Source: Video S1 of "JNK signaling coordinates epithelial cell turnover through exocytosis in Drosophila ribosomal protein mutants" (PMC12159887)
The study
The authors compare developing wing pouches (the oval part of the larval wing disc that becomes the adult wing blade) of wild-type larvae and of larvae lacking one copy of a ribosomal protein gene such as RpS3. They examine cell death, cell proliferation, JNK signalling and secretion.

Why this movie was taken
It is the wild-type control in a set of calcium movies; other movies show RpS3/+ discs, with or without the JNK inhibitor Puckered. The calcium reporter GCaMP6m was expressed in the wing pouch. Discs were dissected from wandering third-instar larvae and cultured in medium with low-melting agarose. The single panel is in pseudocolour; from the frames, black/blue appears to be low signal and green/yellow higher (no colour key). The related figure uses stacks of 3 confocal images (4 µm). Frames are stated to be 10 s apart, with 20 min of imaging; the file has 361 frames, which does not fit both figures, so real duration is unsure. No clock or scale bar is visible in the supplied frames.

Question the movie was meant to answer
Does calcium signal in the wild-type wing pouch change over time, and if so where and for how long?

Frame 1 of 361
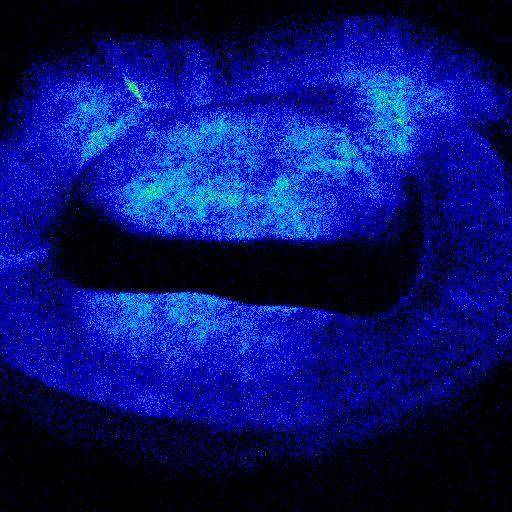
The wild-type wing pouch is a folded sheet of tall, tightly packed epithelial cells, held in culture here with its GCaMP6m reporter, which brightens when it binds cytosolic calcium. In wing disc cells, as known from other work, calcium leaves the endoplasmic reticulum through IP3 receptors, enters across the plasma membrane and is pumped back into the stores by SERCA. Gap junctions couple neighbouring cells, so a rise can stay within one cell, spread to a small group or cross the pouch as a wave. The movie asks which of these, if any, a healthy disc does by itself, as the baseline for RpS3/+ discs.

At this moment most of the tissue sits at low GCaMP signal, with broad, soft-edged patches of moderate signal on both sides of a dark gap and in the flanking tissue. No wavefront or cluster of sharply bright cells stands out; one thin bright streak near a fold could be a single active cell or cell process. The gap is probably a fold or lumen, or tissue curving out of the thin optical stack, rather than calcium-poor cells. The patches may reflect higher calcium, but also more reporter or thicker tissue in focus, and only change over time can separate these.

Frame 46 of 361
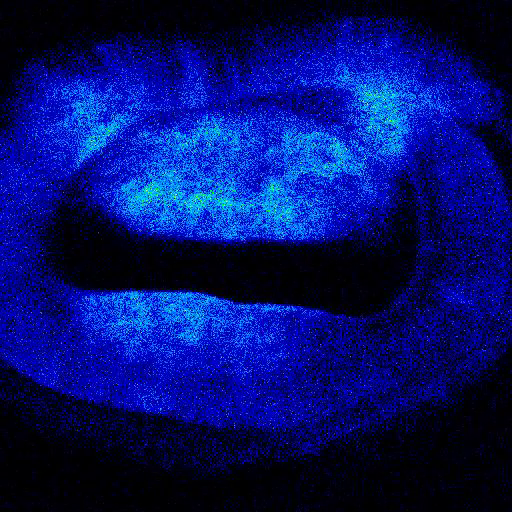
Two small calcium transients die away at once while the rest of the disc holds steady. The thin bright streak beside the fold and a fainter short band in the flanking tissue at one end of the dark gap are both close to baseline by frame 3. The tissue around them barely moved, so calcium was probably cleared from the cytosol, although a thin process leaving focus is possible. Their onset was not recorded. The visible decay took about two frames, 7 to 20 s depending on the true interval, so these are the tails of brief events. Local calcium bursts in other wing disc work last about 44 s (PMC4980486). Neither spread visibly to its neighbours. Two faint flickers, in the flank beyond the other end of the gap at frame 19 and near the pouch at 42, are close to the limit of detection.

The broad patches in the pouch and flanks keep their places and roughly their brightness, and no wave crosses them. This favours uneven reporter level or tissue thickness over active signalling, though steadily higher calcium would look the same.

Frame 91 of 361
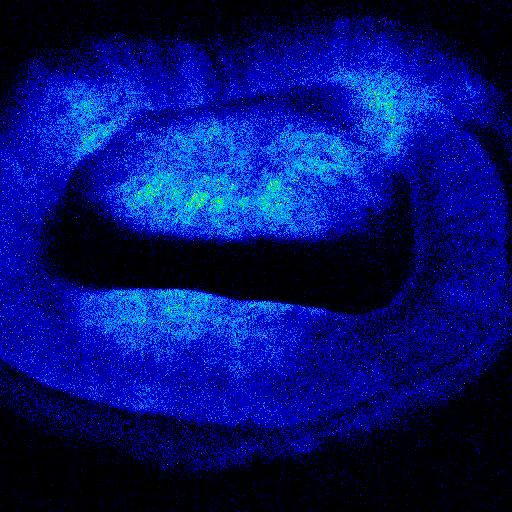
A single cell or tiny cluster in the pouch fires a strong, very short calcium spike. Midway between the fold and the dark gap, GCaMP jumps from baseline to by far the brightest point in the disc within one frame at 83, is much weaker at 84 and is back to baseline by 85. The event therefore lasted about two frames, roughly 7 to 20 s. Surrounding cells did not visibly brighten, so the calcium, or any messenger behind it, did not pass to them in sufficient amounts to trigger them. The source of the calcium is open. In other work, local spikes in discs kept in plain Schneider's medium persisted when IP3 receptors and store-operated entry were blocked with 2-APB (PMC5317010), so store release through IP3 receptors should not be assumed. A dividing or dying cell is also possible, but nothing here shows its fate.

Weaker spikes fire in the flanking tissue at frames 48, 61 and 89, each lasting one or two frames, and a dimmer one at 68 to 77 fades more slowly. The broad patches keep their pattern as the tissue slides slightly, which again favours uneven reporter or thickness. So far, activity is local and scattered, without a wave.

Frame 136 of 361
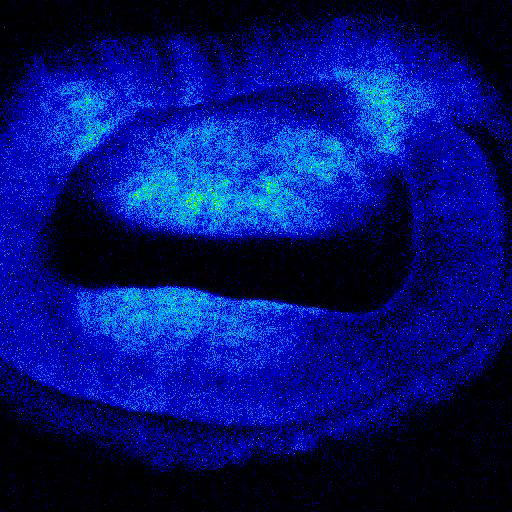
Small groups of cells now fire together, producing the largest calcium transients so far. In the patch across the gap from the main pouch region, a short strip running inward from the gap edge brightens from about frame 100, peaks at 104 and is gone by 108. Then, at one end of the gap, a wider strip switches on within a single frame at 121, spanning most of the tissue from the gap edge outward. It falls to less than half by 123 and fades to near baseline by about 130. At its largest it covers only about 2% of the imaged tissue. The strips' shape suggests tall cells seen lengthwise, with calcium raised along most of their length; the wider one probably spans a few coupled neighbours.

A weaker spot appears slightly farther along the same gap edge at frame 128 and is gone by 135. Calcium or IP3 may have passed through gap junctions and faded, or this may be an independent spike. Short single-site spikes also occur at the outer rim at 109 and near the fold at 112 to 114.

The tissue that fired at 121 was dim beforehand, so it contains working reporter; either resting calcium or reporter level may be low there. The broad patches stay essentially stable, and no pouch-wide wave appears.

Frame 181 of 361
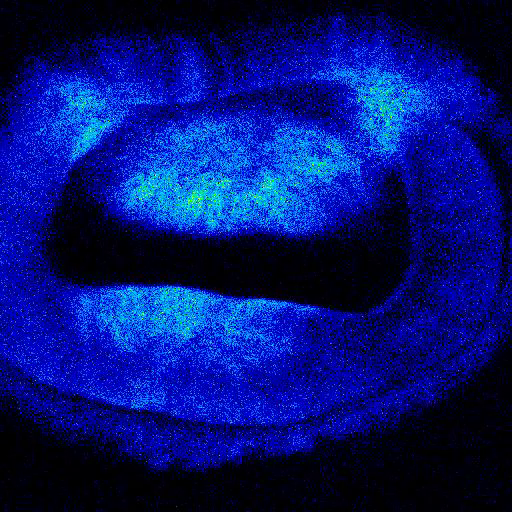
The wing disc becomes quieter, but not silent. No cell group fires as strongly as the earlier strips, and after frame 136 the first clear activity is a cluster of three weak, separate events at frames 156 to 158: a speck across the gap, a spot beyond one end of the gap, and a faint elongated signal in the outer tissue beyond the fold. Each lasts about one to four frames. They lie far apart with no signal between them, so near-coincidence is more likely than spread. Both ends of the dark gap otherwise stay at rest, including the cells that fired the large strip.

The other change is slow. The broad patch bordering the gap on the side away from the main bright pouch region gradually brightens and becomes more sharply mottled, without an advancing front. A small rise in resting calcium is possible, but this tissue slides slightly across the field and the pouch's own rim on the gap dims over the same period, so tissue settling into focus is the more likely cause.

Healthy cells in this disc thus pass through lulls between spikes, with resting calcium probably held steady by continuous clearance.

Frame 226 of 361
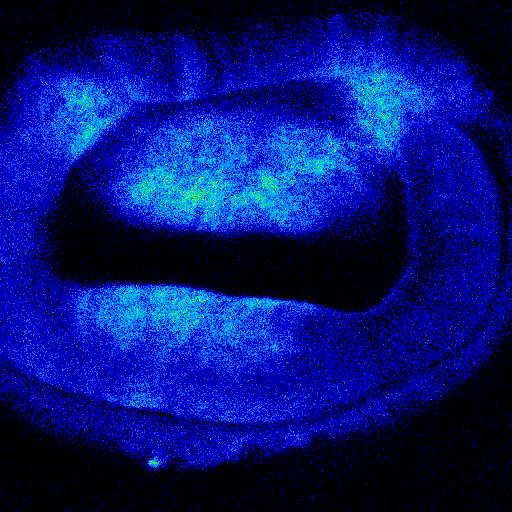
Calcium activity picks up, in the pouch as well as in the flanks. A streak in the flanking tissue beyond one end of the gap, on the side that fired the large strip, is bright at frames 187 to 189 and at baseline before and after. Two separate cells or tiny clusters in the pouch, close to the fold, then fire together at frames 192 to 194. No signal is visible between them, so they may share a trigger or simply coincide. At frame 216 a compact, strong spike fires where the bright flank meets the same end of the gap. Most of these last one to three frames, about 3 to 30 s, and their neighbours do not visibly respond.

One flanking site near the outer edge fires at 211 and again at 218, where a spike was also seen at frame 48. Some cells therefore appear more excitable than others, although neighbours in the same place would look alike.

At the disc's outer margin, a compact spot appears abruptly at frame 226. A spontaneous spike, an edge cell stressed by dissection or a fluorescent fragment moving into focus could each look like this. The patch bordering the gap keeps its mottled signal without a front, which still favours tissue settling.

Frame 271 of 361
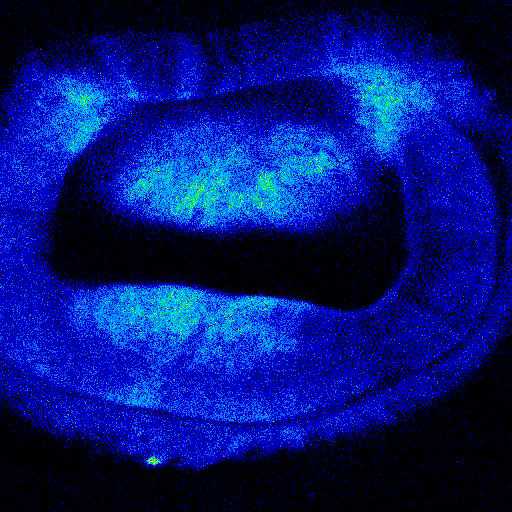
Short, isolated spikes continue at scattered sites on all sides of the gap. A spot on the gap's edge fires at frame 229, at the end where the large strip fired. At the opposite end, a narrow streak directed outward fires at 239 to 242, close to where the opening frames showed a fading band. A strong spike in the bright flank follows at 245 to 247. Across the gap from the main pouch region, one small cell or cluster fires on the gap edge at 258 to 261 and another deeper in the tissue at 259 to 264. These two overlap in time, but the tissue between them stays dark. None of the spikes visibly recruits its surroundings.

The spot at the outer margin behaves differently. Its first flash had faded almost to background by 229, like an ordinary spike, but from 231 it returns in the same place and gradually brightens through 271. A stressed edge cell that cleared calcium once and then could not would fit well; a fluorescent fragment moving in and out of focus remains possible.

The pouch's mottling sharpens slightly near the gap while its opposite edge dims, without a front. Slow tissue drift through focus probably explains this better than a calcium wave.

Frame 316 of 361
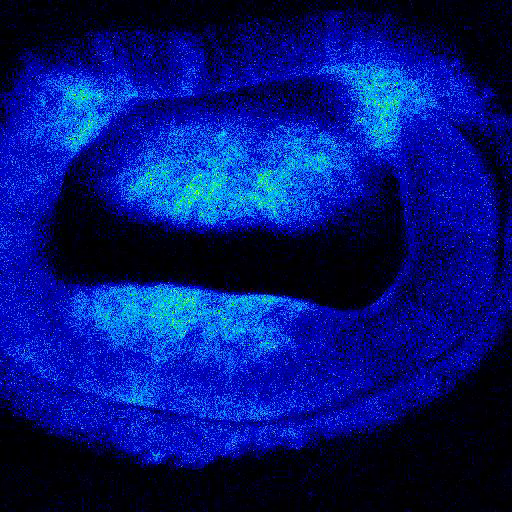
Cells keep firing occasional brief spikes, now mostly outside the main pouch region. A streak beyond one end of the gap fires at frame 285, near the place where a similar streak fired at 241, so that stretch of tissue seems prone to firing. A small group in the bright flank beyond the fold fires at 302, and a compact cell or cluster within the patch across the gap fires at 305 to 307. Each lasts one to three frames and stays where it began. The rest of the disc stays at baseline, without a wave.

The long-lasting signal at the disc's outer margin finally ends. It peaks around frames 281 to 285, stays strong until about 309, then falls steeply and is only a faint trace by 316. Counting from its return at 231, it lasted about 85 frames, roughly 5 to 14 min, far longer than the spikes elsewhere, and its neighbours never visibly responded. A damaged edge cell may have finally lowered its calcium, or ruptured and lost its reporter. Debris leaving focus is also possible, so I would not count it as normal signalling.

The patch bordering the gap stops brightening and dims slightly. A slow focus change would do this, though a small change in resting calcium cannot be excluded.

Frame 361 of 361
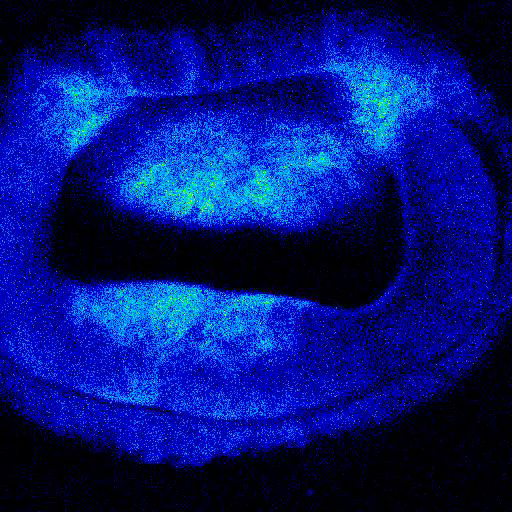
A pouch cell or small group fires one of the strongest calcium spikes of the movie, and several weaker ones follow. Within the main bright pouch region, between the fold and the dark gap, GCaMP rises at frame 331, peaks at 332 and is close to its usual level by 336. The spike therefore lasted about five frames, roughly 17 to 50 s, with no visible response beyond the small group. This movie does not identify the calcium source. Because the cells brightened well above the patch around them, the reporter there was not saturated at rest, so a sizeable wave should have shown.

Some sites fire again. A speck appears at 336 to 337 where the strip across the gap fired near frame 104. The flank site that fired at 48, 211 and 218 fires at 341 to 342, and the site at the end of the gap that fired at 216 fires at 357. An elongated signal just beyond the fold lasts from about 353 to 357. Repeated firing suggests locally excitable cells, although recurrence in one cell cannot be told from firing by close neighbours.

The margin spot does not return, and the broad patches persist. This wild-type disc has shown brief, local spikes throughout and no visible pouch-wide wave. It is one disc in culture, so it cannot show how typical that rate is.

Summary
The wild-type wing disc keeps calcium signal steady across most of its epithelium, while single cells or small groups fire brief local spikes throughout the movie. About 47 distinct events occur besides one long-lived margin spot, some of them faint. Most stay above half their peak for one or two frames, and the longest for about six. Times are uncertain: each frame is 3.3 to 10 s, although 361 frames at the stated 10 s make exactly 60 min. Pouch cells spiked strongly at frames 83, 192 to 194 (two sites) and 331 to 335. A strip across the gap fired at 100 to 107, and a larger strip at one end of the gap at 121, followed nearby by a spot at 128 to 134. Flanking tissue fired at 187, 216, 241, 246, 285 and 302, among others. Frames 136 to 181 were quieter, with three weak events. The patch across the gap brightened slowly until about frame 300 and then dimmed, probably as tissue drifted through focus, although a small change in resting calcium is possible. A margin spot flashed at 226, faded, returned at 231 and lasted until about 316, possibly from damage or debris.

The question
Yes: calcium signal in the wild-type pouch changes over time, but briefly and locally. Strong spikes lie between the fold and the dark gap at frames 83, 192 to 194 and 331 to 335. Others arise across the gap, around its ends and in flanking tissue whose pouch identity is unclear. The shortest last one or two frames (about 3 to 20 s), and the strip at 121 has a faint tail of about ten frames (about 30 to 100 s). The largest response covers about 2% of the imaged tissue, and no pouch-wide wave appears. Culture conditions could explain this: in other work, discs in Schneider's medium showed local spikes, and oscillating waves needed added fly extract (PMC5317010). One disc without a calibrated baseline cannot establish a typical rate or resting calcium level.

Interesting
1. Some places fire repeatedly. One flank site fired at 48, 211, 218 and 341, and another, where the flank meets the end of the gap, at 216 and 357. A few cells may be more excitable, for example through higher phospholipase C activity, as proposed for initiator cells (PMC8601605). Confidence is moderate for the sites and low for the cause. A nuclear or membrane marker for tracking cells, with event maps across many discs, would test it.

2. Spikes stay local, apart from small groups and a possible spread to the spot at 128. Published local spikes in Schneider's medium resisted 2-APB (PMC5317010), and calcium bursts remained after IP3 receptor knockdown (PMC4980486), so these spikes need not depend on IP3 receptors. I am confident that spread was limited, but not of the cause. Receptor and Innexin 2 knockdown, calcium-free medium and faster imaging would test it.

3. The margin spot flashed, recovered, then stayed bright for about 85 frames. A stressed edge cell that first clears calcium and then fails to would fit. Confidence is low, since debris could also move through focus; a membrane marker with a caspase reporter or death dye would distinguish them.

